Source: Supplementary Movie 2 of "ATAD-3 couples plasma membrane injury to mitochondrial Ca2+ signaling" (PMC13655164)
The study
The authors wound the epidermis of living, levamisole-immobilised young adult C. elegans, mostly with a pulsed UV laser, and film calcium inside mitochondria to ask which proteins control its entry after injury.

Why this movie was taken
It is the mutant counterpart of a wild-type movie of the same small wound. The animal is an mcu-1(ju1154) deletion mutant, lacking the pore-forming subunit of the mitochondrial calcium uniporter. Single panel, one green channel: mito::GCaMP5, a calcium sensor targeted to mitochondria in the epidermis, brighter when mitochondrial calcium rises. Small-scale wounding uses a 355 nm laser at about 60% power, giving a wound about 1 µm across. Imaging is by spinning-disk confocal with a 100x objective. The wound site and the moment of wounding are not marked in the first and last frames; the frame interval and total duration are not stated. A white scale bar is drawn, but its length is not given for this movie.

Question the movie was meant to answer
In an animal without MCU-1, does the mitochondrial calcium signal change after a small laser wound, and if so, where and when?

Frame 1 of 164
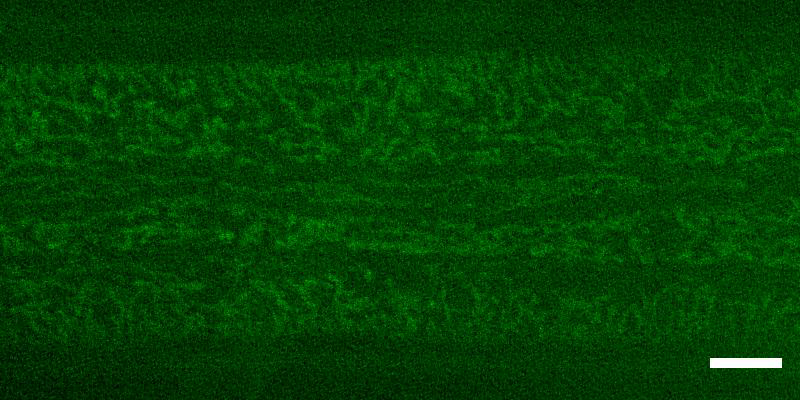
The lateral epidermis of this worm is mostly hyp7, a large syncytium lying just beneath the cuticle, so a micron-wide hole injures part of one shared cytoplasm rather than killing a single cell. In earlier work on this tissue, wounding raised cytosolic calcium through the TRPM channel GTL-2 and internal stores. Mitochondria then took up calcium through the MCU-1 uniporter, driven by the negative voltage across their inner membrane, and the resulting mitochondrial superoxide promoted actin-based closure. This animal lacks the uniporter's pore, so the laser will test whether any wound calcium still reaches the matrix, where mito::GCaMP5 sits.

The epidermis now appears to be at rest, with low matrix calcium: the sensor is faint throughout, and neither the whole field nor the close-up shows a bright focus, a spreading front or a hole. The weak signal still outlines the mitochondria as threads and clumps, running lengthwise along the middle of the body and more crosswise near its two edges, where the epidermis probably thins over body-wall muscle. The network therefore looks broadly intact without MCU-1. Because GCaMP5 brightness depends on sensor amount as well as calcium, the slight patchiness need not mean local calcium differences, and this frame serves as the baseline.

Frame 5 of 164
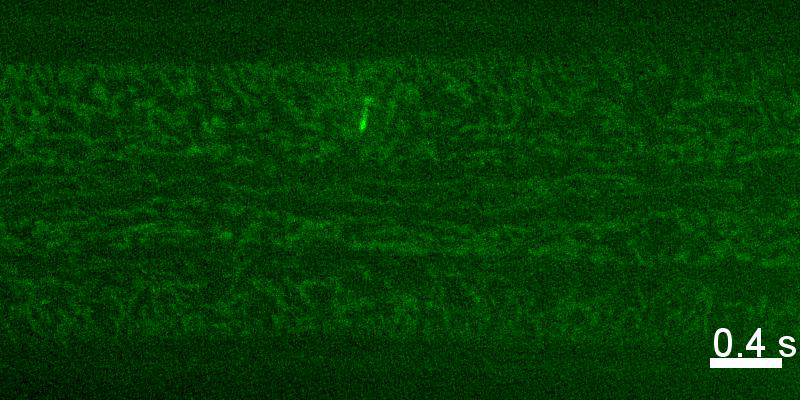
A single short rod, probably one mitochondrion or a tight cluster, has begun to raise its matrix calcium in the lateral epidermis, between the midline and one body edge. The movie's clock starts two frames after the baseline, presumably at the laser pulse. mito::GCaMP5 in the rod is faintly up at 0.2 s and much brighter at 0.4 s, strongest at the end nearer the midline. The rod lies along a faint thread that was already there before the clock started, so the calcium seems to be entering an existing mitochondrion.

A diffuse haze also appears around the rod from 0.2 s and is stronger at 0.4 s, while the threads inside it do not brighten. It is probably cytosolic calcium reported by a little sensor outside mitochondria, which would put the wound at or beside the rod; no hole is visible to confirm this.

A step-by-step rise along an existing thread fits calcium entering an intact compartment better than an instant flash of laser-induced autofluorescence, although damaged, glowing material cannot yet be excluded. If it is calcium, some reaches this matrix without MCU-1, perhaps through another transporter or through inner membrane torn by the laser.

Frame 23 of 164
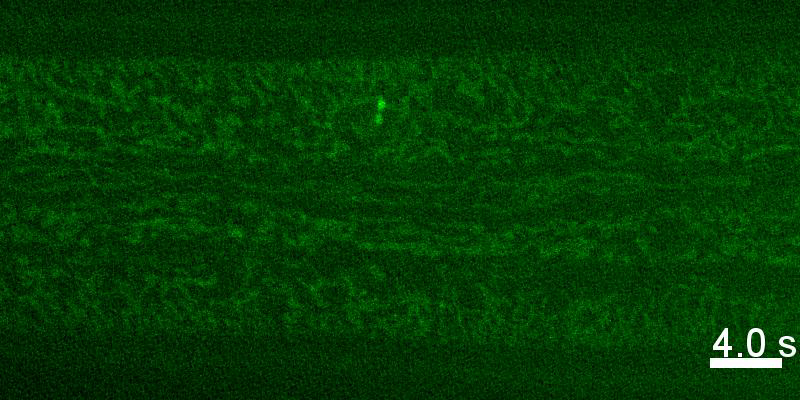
Cytosolic calcium has probably spread outward from the wound and begun to fall, while only the one rod has taken calcium into its matrix. The haze around the rod peaks at about 1.0 s close by and about 1.6 s at two-thirds of a scale-bar length away, and at 4.0 s roughly 40 to 50% of it remains. This outward delay fits a diffusing signal better than blur from the rod, though brightening in deeper tissue is possible. Threads inside the haze do not gain contrast, so these MCU-1-deficient mitochondria apparently met raised calcium without detectably taking it up. In the paper's wild-type movie of the same wound, a similar haze spreads and mitochondria within about one scale-bar length brighten several-fold by 2 s.

mito::GCaMP5 fills the whole rod by about 1.0 s, stays near its peak until about 1.6 s, with the brightest spots at the display limit, then fades. By 4.0 s the rod is two beads, set closer together than its two bright ends were. Calcium may be leaving the matrix, but a torn mitochondrion losing sensor, or one contracting, would look similar.

From about 1.6 s the whole network is also carried along the body axis, more at one end than the other. Muscle contraction triggered by the laser, or slippage of the animal, could do this.

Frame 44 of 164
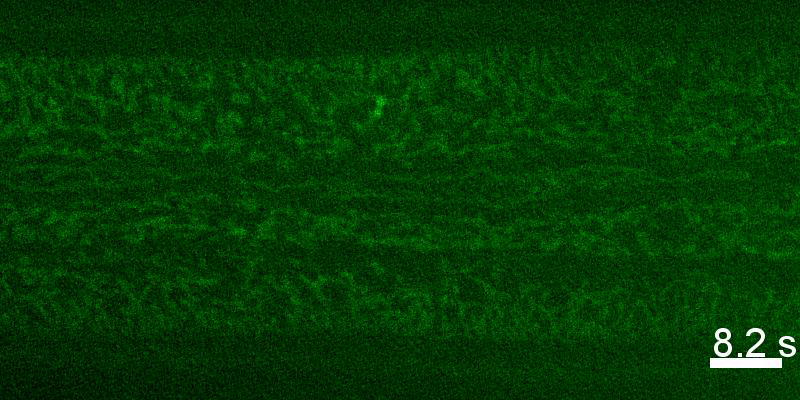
The one responding mitochondrion, or tight cluster, is slowly losing its remaining signal, while the other epidermal mitochondria stay at baseline. Its mito::GCaMP5 signal climbed in about a second, but the fall is much more gradual: the rod is still visible from 4.0 to 8.2 s and ends dimmer, yet still above its neighbours. A fast rise and slow decline would fit a brief calcium entry followed by slower export or buffering in the matrix, though sensor leakage could contribute.

The two beads draw closer until they lie about half as far apart as the rod's ends were at its peak. The mitochondrion may be shortening, or its calcium may be falling first at the tips; the surrounding tissue is not compressed enough to explain it. The whole network stays displaced along the body axis, and the rod is carried with it.

The haze around the rod keeps fading and is nearly gone by 8.2 s, so the probable cytosolic calcium rise lasts several seconds. No delayed wave or second site appears. In the wild-type movie the same wound leaves a whole patch of mitochondria bright at this time, so the mutant's confinement to one rod fits the uniporter normally carrying wound calcium into the surrounding network.

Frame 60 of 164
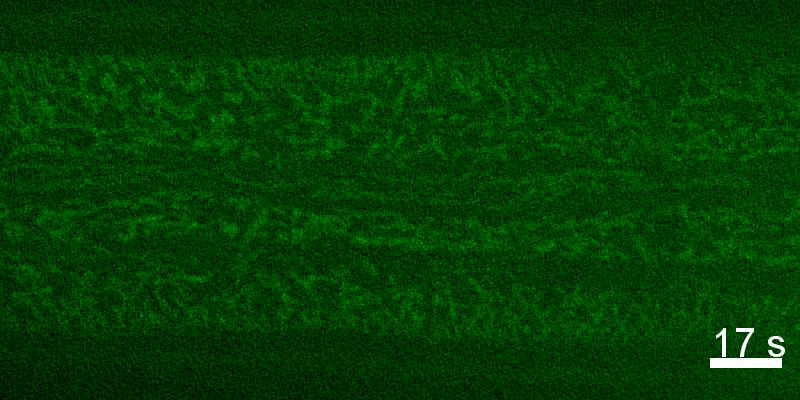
The responding mitochondrion, or tight cluster, has now lost its raised signal, so the mutant's only detected matrix response is over. Both beads are still visible at 9.2 and 9.8 s, the one nearer the body edge slightly brighter; only that bead stands out by 13 s, and by 14 s the site cannot be told from the surrounding network. The end that brightened later therefore also faded last, suggesting the two ends, or two adjacent mitochondria, handled calcium somewhat separately.

A faint thread remains in the rod's place at about the brightness of its neighbours. The mitochondrion therefore did not vanish or lose most of its sensor, which favours calcium export or buffering, probably through exchangers that do not need MCU-1, over a burst organelle. The neighbouring mitochondria keep their baseline mito::GCaMP5 signal, so field-wide bleaching does not explain the loss. The wild-type patch instead stays bright throughout this period.

The network slides most of the way back along the body axis between about 13 and 17 s, so whatever moved the tissue has relaxed. No late wave or second focus appears by 17 s, although after about 10 s the frames come roughly a second apart, so a brief local flash could be missed.

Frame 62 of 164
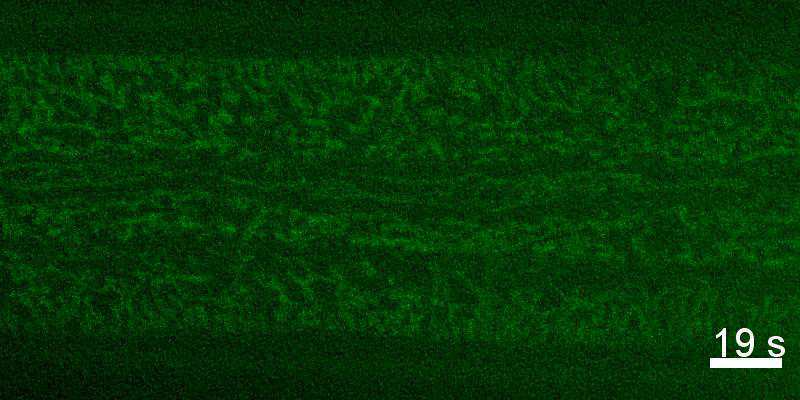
The epidermal mitochondria stay at rest from 17 to 19 s: mito::GCaMP5 shows no new focus, no spreading rise and no rebound in the mitochondrion that responded earlier. Small differences in the brightness of individual threads are no larger than the frame-to-frame noise, so they are not evidence of calcium entry.

The network also keeps its layout, with lengthwise threads along the midline and crosswise ones toward the body edges, and no visible wave of swelling or fragmentation. Without MCU-1, then, there is no sign so far of a slower uptake route gradually filling the matrix, at least within this sensor's detection limit. That does not show the cytosol is quiet as well. In earlier work on this tissue, wound-induced calcium stayed raised for at least an hour (PMC7855202). Here the early haze, probably cytosolic calcium, has not returned, but a lower, lasting cytosolic rise would be largely missed by a matrix sensor if the mitochondria cannot take calcium up.

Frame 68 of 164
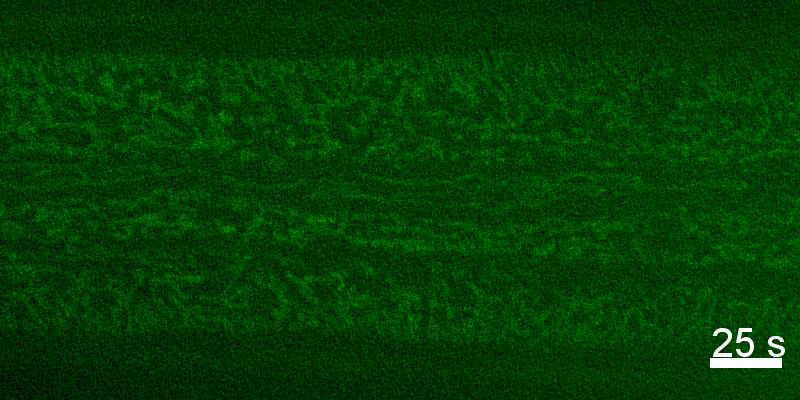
The epidermal mitochondria stay at rest from 19 to 25 s. mito::GCaMP5 shows no new focus, front or gradual brightening, and individual threads vary only as much as they do between neighbouring frames. The mitochondrion that responded earlier does not fire again, so its calcium rise still looks like a single transient rather than the first of repeated flashes.

This quiet probably reflects a real lack of calcium uptake rather than a failed sensor, because the earlier rise, if it was calcium, shows that mito::GCaMP5 can report it in this animal. A small or very slow rise could still be hidden in the noise. The lengthwise and crosswise threads also keep their arrangement, giving no sign that damage is spreading through the shared cytoplasm of hyp7. These frames cannot show whether the wound itself is closing, since neither the membrane nor actin is labelled.

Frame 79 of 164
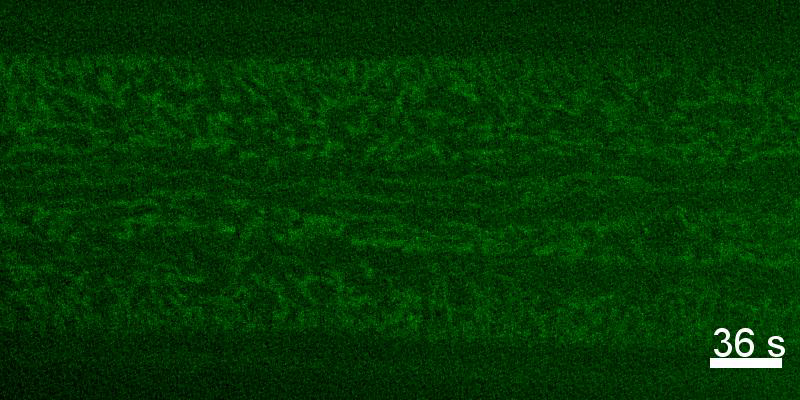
The epidermal mitochondria remain at rest from 25 to 36 s, with no spreading rise in mito::GCaMP5 and no second response from the mitochondrion that brightened earlier. One lengthwise thread near the midline looks slightly brighter at 36 s, but only in that last frame and barely above the noise, so it is not yet evidence of calcium entry. The threads keep their positions, and none visibly swells or breaks into fragments.

The longer the quiet lasts, the less likely it is that the mutant's uptake is merely delayed by seconds. For mitochondria near the wound, losing MCU-1 is probably the main reason: in the wild-type movie a patch reaching about one scale-bar length from the wound brightened and is still bright at this time. Mitochondria farther away say little, because they stay dark after this small wound even in the wild type, so calcium there probably never rises enough to challenge them. One alternative remains for the nearby ones: the mutant's mitochondria may have lost some of the inner-membrane voltage that drives uptake, which a voltage dye would be needed to test.

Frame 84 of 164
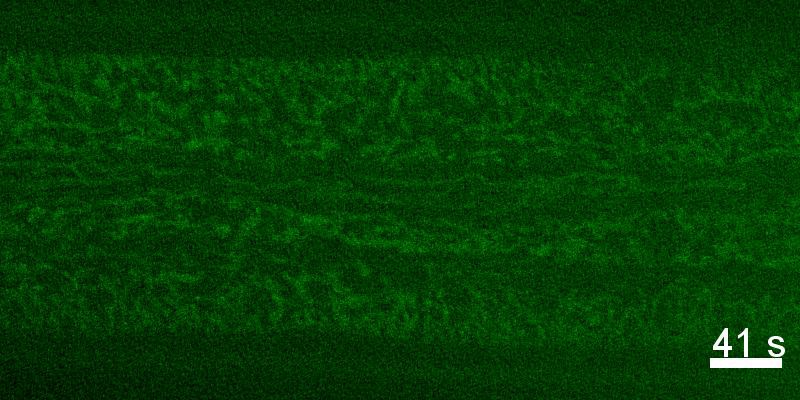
The epidermal mitochondria stay at rest from 36 to 41 s, with no new focus, no spreading front and no second response from the mitochondrion that brightened earlier. The lengthwise thread near the midline that looked slightly brighter at 36 s does not go on brightening or pass a rise to its neighbours, so it was probably noise or a slight focus change rather than calcium entry. Any faint lift in mito::GCaMP5 at 41 s also appears outside the body, so it does not report matrix calcium.

The threads keep their layout, with no visible rounding or fragmentation. This says little about matrix calcium: in earlier work on this tissue, wound-induced fragmentation depended on cytosolic calcium and MIRO-1, took minutes to spread, and still occurred in mcu-1 mutants (PMC7044169). An intact network at this time more likely means that the wound is small, or that it is still too early.

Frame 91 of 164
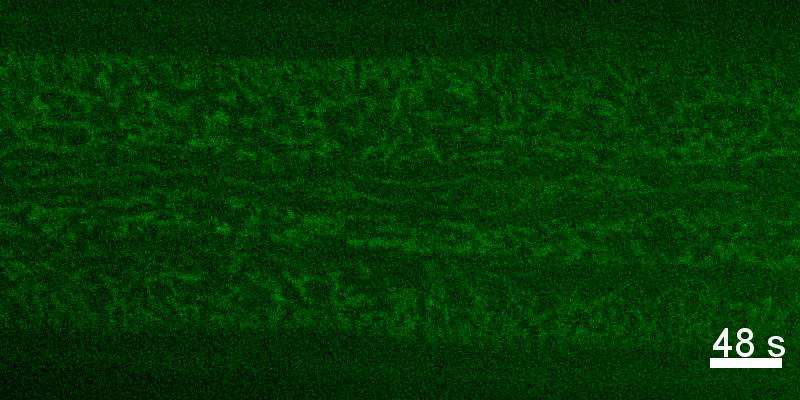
The epidermal mitochondria stay at rest from 41 to 48 s. mito::GCaMP5 shows no new focus, front or gradual climb, and the mitochondrion that responded earlier does not fire again. A lengthwise thread beside the midline stays slightly brighter than its neighbours in most of these frames without rising further. A steady difference like this more likely reflects extra sensor or more densely packed mitochondria than calcium entry. The slight dimming at 48 s is spread across the field and no larger than the flicker between frames, so it is not evidence of calcium leaving the matrix.

The threads also keep their arrangement, with no visible swelling or breakage. No slow leak of calcium into the matrix, through routes other than MCU-1, has built up a detectable signal. If the early haze was cytosolic calcium, the strong push for such a leak lasted only several seconds, so the quiet could mean a weak route, a brief exposure, or entry balanced by export.

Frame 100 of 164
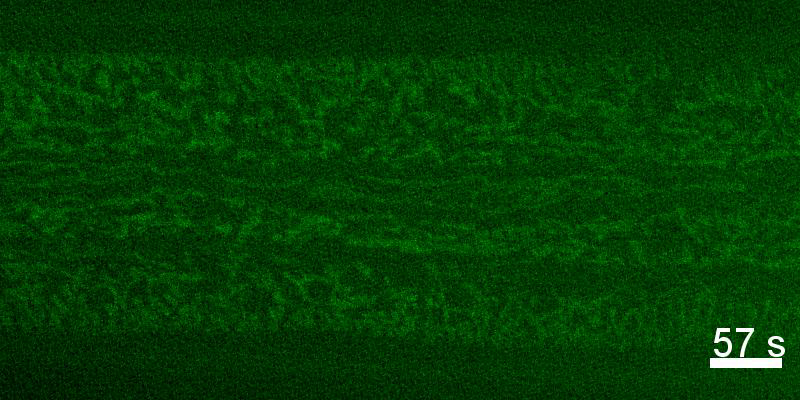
The epidermal mitochondria stay at rest from 48 to 57 s: mito::GCaMP5 shows no new focus, front or sustained rise, and the mitochondrion that responded earlier remains indistinguishable from its neighbours. The slight lift at 57 s follows a dimmer frame at 56 s and extends into the background outside the body, so it does not report calcium entering the matrix.

The same lengthwise and crosswise threads can be followed throughout, with no visible swelling, fragmentation or retreat from any point. Nearly a minute into the movie's clock, the mutant's only detected matrix response is still the early transient in one mitochondrion or tight cluster. The steady baseline argues against a large, delayed uptake that bypasses MCU-1. Bleaching could hide little: the body's signal above background is flat, and threads far from the wound have lost only about 5% of their contrast since the start, so any masked rise would have to be of that small size.

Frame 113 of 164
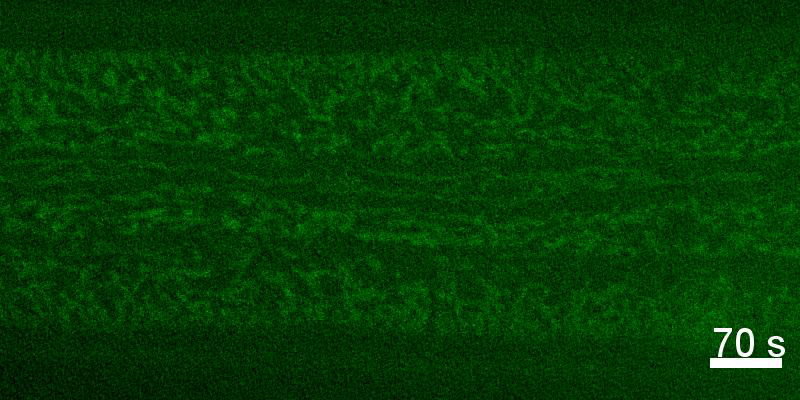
The epidermal mitochondria still show no clear calcium uptake from 57 to 70 s: mito::GCaMP5 stays near baseline along the threads, and the mitochondrion that responded earlier does not fire again.

The one change is at the body edge far along the animal from that early response, where a diffuse patch about one scale-bar length across appears at 67 s, is clear at 68 s and is still there at 70 s. It does not sharpen into threads and reaches the background just outside the body, so it looks more like diffuse or out-of-focus light than calcium entering individual matrices. The body then starts to shift along its axis at 68 to 70 s, moving first at that same end. Because the patch appears just before the shift, movement alone does not readily explain it. A brightening in deeper tissue, or in sensor outside mitochondria, linked to the muscle activity that follows is possible but a guess. Only persistence, and a rise that follows the mitochondrial threads, would make this a candidate for late uptake without MCU-1.

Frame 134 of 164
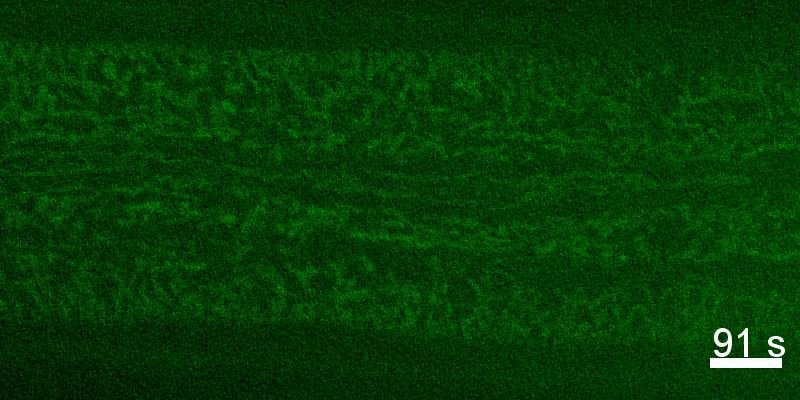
The epidermal mitochondria still show no clear calcium uptake from 70 to 91 s, and the late haze at the far body edge fails the test set for it. The haze lasts through about 80 s, so it was more than one-frame flicker, but it weakens from about 84 s and is mostly gone by 91 s. It never sharpens into threads, and the crosswise mitochondria there are no brighter as it clears. Its source is unsettled: out-of-focus light from tissue shifting underneath is plausible, and so is a slow calcium rise in deeper tissue or in sensor outside mitochondria, since the haze came up just before the body wall moved.

The body also drifts and tilts slightly, probably through residual movement despite levamisole, but the same network remains recognisable, with no visible swelling or fragmentation. The mitochondrion that responded early does not fire again. A minute and a half into the movie's clock, nothing shows a slower route replacing MCU-1 within mito::GCaMP5's detection limit.

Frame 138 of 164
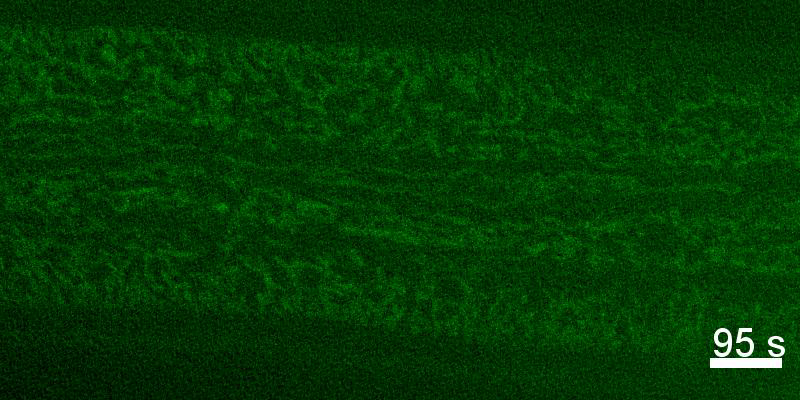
The body wall bends or tilts more strongly from 91 to 95 s, while the epidermal mitochondria show no clear calcium uptake. At one end of the field both body edges and the threads between them shift the same way in small steps, by about a quarter of a scale-bar length in all, while the other end moves less and slightly the opposite way. The mitochondria are thus being carried with the tissue rather than travelling through it. Levamisole paralyses worms by overstimulating muscle acetylcholine receptors, so slow residual muscle contraction or relaxation is a likely cause, though slipping of the mounted animal would look similar.

A few short threads and clumps near the midline look slightly sharper by 95 s, but they were already visible and move with their neighbours. A focus change explains this better than matrix calcium rising, which mito::GCaMP5 would report as brightening without needing movement. The mitochondrion that responded early shows no second response, and the network remains recognisable without visible fragmentation. If muscle movement stirs any epidermal calcium, none detectably enters these MCU-1-deficient mitochondria.

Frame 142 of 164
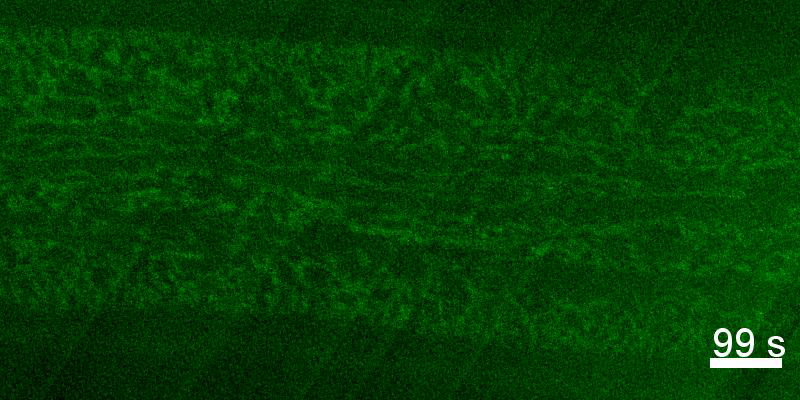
The epidermal mitochondria still show no clear calcium uptake from 95 to 99 s, and the bending of the body wall has largely paused: both edges and the lengthwise threads near the midline move only slightly. Residual muscle activity or slippage has probably eased. As the tissue steadies, the same mitochondria remain recognisable, with no visible fragmentation, so the earlier displacement did not lastingly disrupt the network.

At 99 s mito::GCaMP5 signal lifts diffusely at the end of the field far from the early response. It appears in that frame only, blurs across several threads and the gaps between them, and coincides with oblique illumination stripes that also cross the background outside the animal. Uneven illumination or out-of-focus light therefore explains it better than calcium entering individual matrices, although a brightening in deeper tissue is not excluded. A real late uptake without MCU-1 would have to persist and sharpen into threads. The mitochondrion that responded early shows no second rise.

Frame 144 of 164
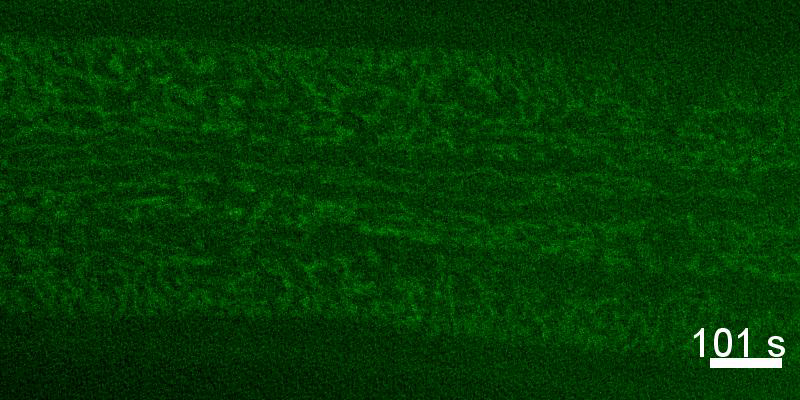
The epidermal mitochondria still show no calcium uptake from 99 to 101 s, and the diffuse lift at the end far from the early response fails the persistence test. By 100 s it has faded together with the stripes that crossed the background, leaving the threads beneath it near baseline. Loss within about a second, over tissue and background alike, supports uneven illumination as the likeliest cause. Calcium export from individual matrices would have dimmed the threads, not the space outside the animal.

The body wall is moving again by 101 s, now partly unbending: the end that had swung furthest comes back, and the whole network slides along the body axis with it. Relaxing muscle or slippage would fit. Some threads in the far region look less distinct, probably because the tissue has moved a little in depth; mito::GCaMP5 dimming from calcium loss is unlikely, as they were already at baseline. The mitochondrion that responded early shows no second rise.

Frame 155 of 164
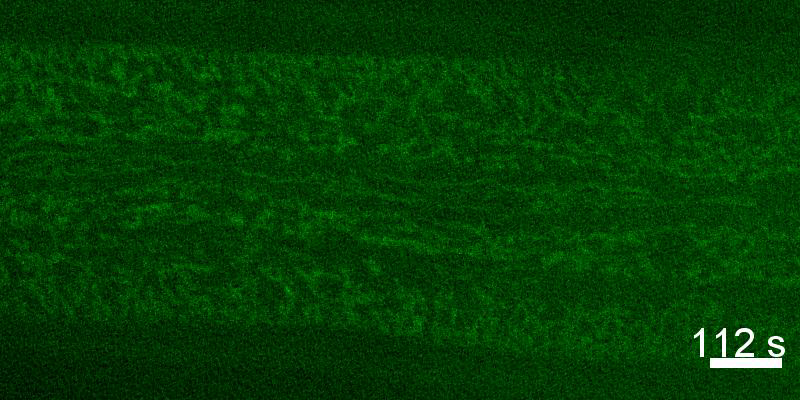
The epidermal mitochondria still show no calcium uptake from 101 to 112 s. mito::GCaMP5 shows no new focus, front or lasting rise, and the mitochondrion that responded early does not fire again. The body wall keeps drifting slightly, with both edges and the threads between them carried the same way, so residual muscle activity or slippage has not fully stopped. At the end far from the early response, a few lengthwise threads near the midline look clearer again by 110 to 112 s without a sustained brightening. This supports the earlier reading that they had moved in depth rather than lost calcium.

Nearly two minutes into the movie's clock, the network shows no visible swelling or fragmentation. The haze that probably marked raised cytosolic calcium around the wound lasted only several seconds, and nothing like it has come back there. If a lower cytosolic rise persists, as in earlier work on this tissue, these MCU-1-deficient mitochondria are not detectably taking it up; without a cytosolic sensor, that later exposure remains an assumption.

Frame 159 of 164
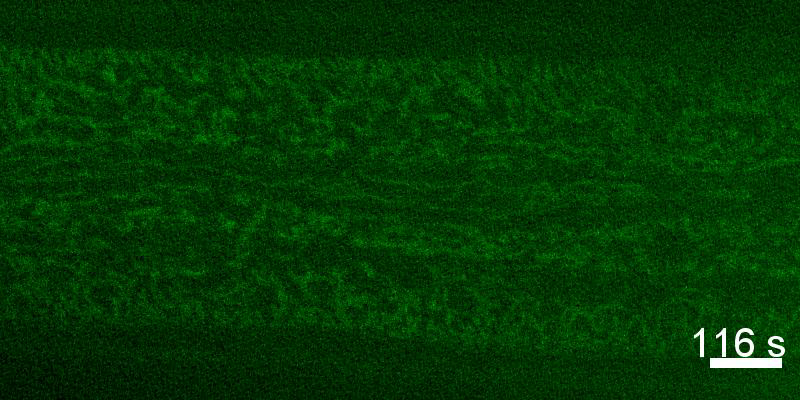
The epidermal mitochondria still show no calcium uptake from 112 to 116 s. mito::GCaMP5 shows no new focus, front or sustained rise, and the mitochondrion that responded early stays silent.

The tissue is instead still moving slightly, mainly sliding back along the body axis, and different depths of the network come into view. A lengthwise bundle near the midline becomes fainter, while a short, curved crosswise thread beside it and looped threads near one body edge become easier to see. Gains and losses side by side fit a focus change. Calcium entry should brighten threads without this trade-off, and export is unlikely to explain the fading because matrix calcium was already at baseline. The loops could suggest mitochondria curling or swelling, a known sign of stress in many cells, but similar loops were already visible at this edge at 41 to 48 s and at 101 to 105 s. The movie therefore still gives no clear sign of late mitochondrial damage.

